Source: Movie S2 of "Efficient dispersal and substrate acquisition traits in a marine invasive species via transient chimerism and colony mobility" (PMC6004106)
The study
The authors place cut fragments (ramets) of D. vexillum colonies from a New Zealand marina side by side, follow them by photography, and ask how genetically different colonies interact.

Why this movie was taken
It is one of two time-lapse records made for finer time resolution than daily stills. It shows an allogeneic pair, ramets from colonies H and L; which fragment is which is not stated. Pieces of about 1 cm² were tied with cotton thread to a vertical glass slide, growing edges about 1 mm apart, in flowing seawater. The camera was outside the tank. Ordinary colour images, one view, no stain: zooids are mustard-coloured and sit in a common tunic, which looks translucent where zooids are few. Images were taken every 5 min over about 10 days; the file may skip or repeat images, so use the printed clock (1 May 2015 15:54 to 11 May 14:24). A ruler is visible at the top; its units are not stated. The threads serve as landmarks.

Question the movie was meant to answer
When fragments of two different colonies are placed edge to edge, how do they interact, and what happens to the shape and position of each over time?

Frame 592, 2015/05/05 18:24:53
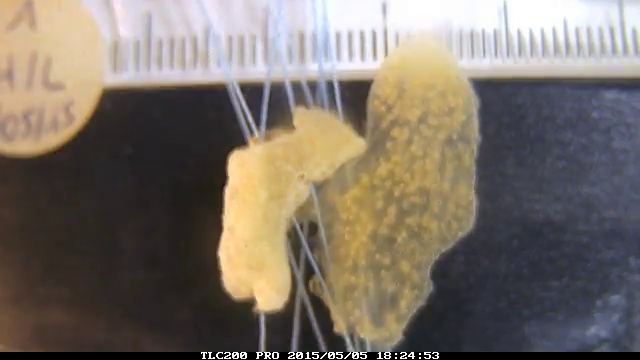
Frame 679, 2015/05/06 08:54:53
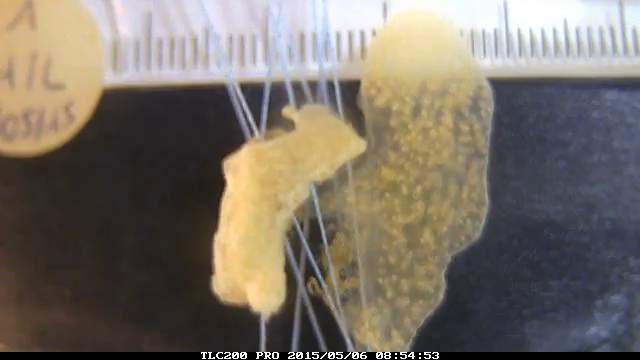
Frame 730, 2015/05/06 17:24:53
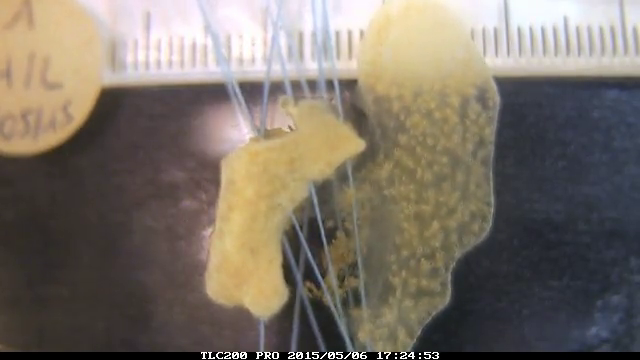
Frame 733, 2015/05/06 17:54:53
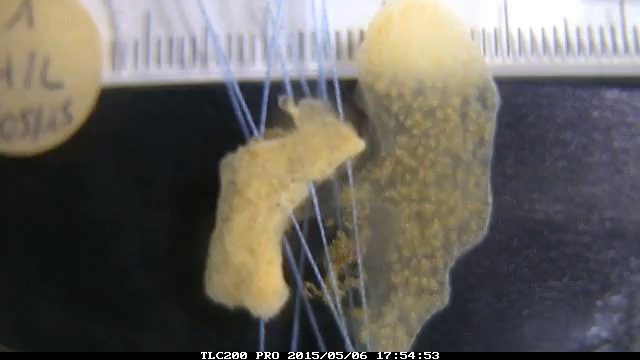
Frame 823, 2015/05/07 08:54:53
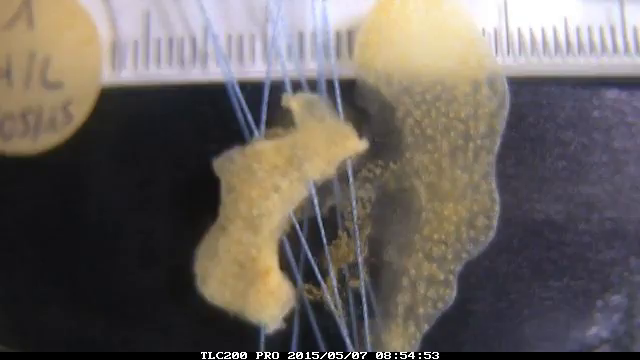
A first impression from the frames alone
The colony relocates as a band of existing zooids: front and rear shift together and nearly empty tunic is left behind. Seen: zooid clusters followed overnight on 5-6 May mostly move one to three small ruler divisions toward the free side and tip. Late in the movie the inner zooid edge and outer flank shift outward by similar amounts (about two divisions each by 05:54 on 11 May, then about two-thirds to one more), so the field moves rather than simply widens. Translucent haze trails behind. Known: didemnid colonies can change shape through living tunic, and growth by budding normally extends an edge without clearing the rear. Inference: tunic remodelling carries zooids forward like a crawling sheet, with some rear zooids perhaps regressing. How whole animals are transported in a cellulose-rich matrix is not explained by the background.

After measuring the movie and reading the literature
Sea squirt colony glides, carrying its zooids along
A sea squirt colony crept away from its neighbour largely by carrying its existing animals along with the advancing edge and leaving nearly empty jelly behind, a gliding movement that the source paper already reports.

Not tested, first: zooid birth and death were not counted, no marks sat in the tunic, force was not measured, and no isogeneic or lone colony was filmed. Cause and mechanism therefore remain open.

A didemnid colony is many small zooids in one shared tunic. It could shift position by budding in front while old zooids die behind, or by carrying living zooids along. The first reader proposed the second for the right-hand colony. The pixels support it as the main motion.

In kymographs zooid streaks slope outward, parallel to the free flank, while threads and glass debris stay vertical. Across ten segments, 333 of 537 in-band points tracked acceptably, and about 320 of those 333 moved outward. Points were re-detected each time, so these are tracks, not separate animals, and 204 remain unresolved. Outer zooids kept pace with the flank in 9 of 10 segments; in frames 904-970 they moved less than half as fast, so added growth at the front is possible there. Over 25-26 hours tracks shifted 16-18 px sideways and 9 px up, about 1.5-2.3 ruler divisions a day; 82% and 93% of moving tracks went outward. The late band stayed 72-81 px wide while both edges advanced, with the inner edge slower at first.

The slide jumped relative to the ruler twice. Rates exclude those jumps. Outside marks read about zero in 9 of 10 segments; the exception overlapped the colony.

Does tunic move too? Haze texture behind the zooids moves, and in 4 of 4 blocks its speed falls to near zero over about 50 px. A sheet stuck to glass at its rear would do this. But the texture is faint, video compression could mimic part of the gradient near the zooids, and a bottom tail of tunic stayed put as zooids left it. I treat dragging as likely, not proven.

Movie S1 shows similar streaks and trailing haze by eye; no zooids were tracked there.

The paper already reports the phenomenon: gliding zooid clusters, zooid-depauperate tunic and movement up to 10 mm/day. For this pair it says genotype L moved away leaving only remnant tunic, and Fig S3 shows it. It says isogeneic pairs also moved but did not retreat from each other. Retreat in this species was recorded again in 2019. What is left as new is zooid-level tracking and a tentative tunic speed profile, in one colony. The finding is real and largely known.

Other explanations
1. Stationary zooids, with budding in front and death behind accounting for all displacement: contradicted by about 320 of 333 accepted tracks and by 25-26 h tracks; <5%.
2. Turnover in addition to transport: about 60%, untested. For: 904-970 zooids lag the flank; debris is left on the glass, nature unknown.
3. Camera or slide artefact: <3%. Jumps excluded; outside marks about zero in 9 of 10 segments.
4. Zooids moving through largely static tunic: about 15%. Against: haze texture moves. For: the bottom tail stays, haze beyond 50 px is nearly still.
5. Passive drag by flow or gravity: about 5%. The two ramets move apart and this one goes upward; flow direction is unknown.
6. Haze motion as an analysis or video-compression artefact: about 30% within 20 px of the zooids, less at 20-50 px. Templates are 13 px wide, and compression could copy zooid motion into neighbouring blocks or freeze faint blocks. Not tested.

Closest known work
Nearest: PMC6004106 (opened), same movie and same phenomenon. Left as new: zooid-level tracks, zooid-versus-flank speed, and the haze speed profile. It cites Carlisle 1961, Birkel 1981, Cowan 1981 and Ryland 1984 on colony motility or its drivers, and Rinkevich & Weissman 1988 for retreat growth in Botryllus; those papers were not opened. PMC6821838 (passages opened): D. vexillum pairs, 4 of 11 non-fused pairs ended with one colony retreating; same species and retreat, no zooid tracking in those passages. PMC3269411 (D. vexillum fusion): search listing only.

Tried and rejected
Yellow-threshold edges hit their left limit and took in haze or debris, so rear speeds in checks (including several near 0) are not used; a check replaced them and is still threshold-dependent. PIV with 23 px windows smeared motion onto bare glass; repeated with 13 px windows at whole-pixel steps of 0.25 px/h. Whole-field median tracks were diluted by static marks, giving 0.2-1.2 px in late segments. One ruler/haze script crashed. Birth and death counts were not attempted: zooids are close to the resolution limit. S1 was not tracked. No tool calls remain for further tests.

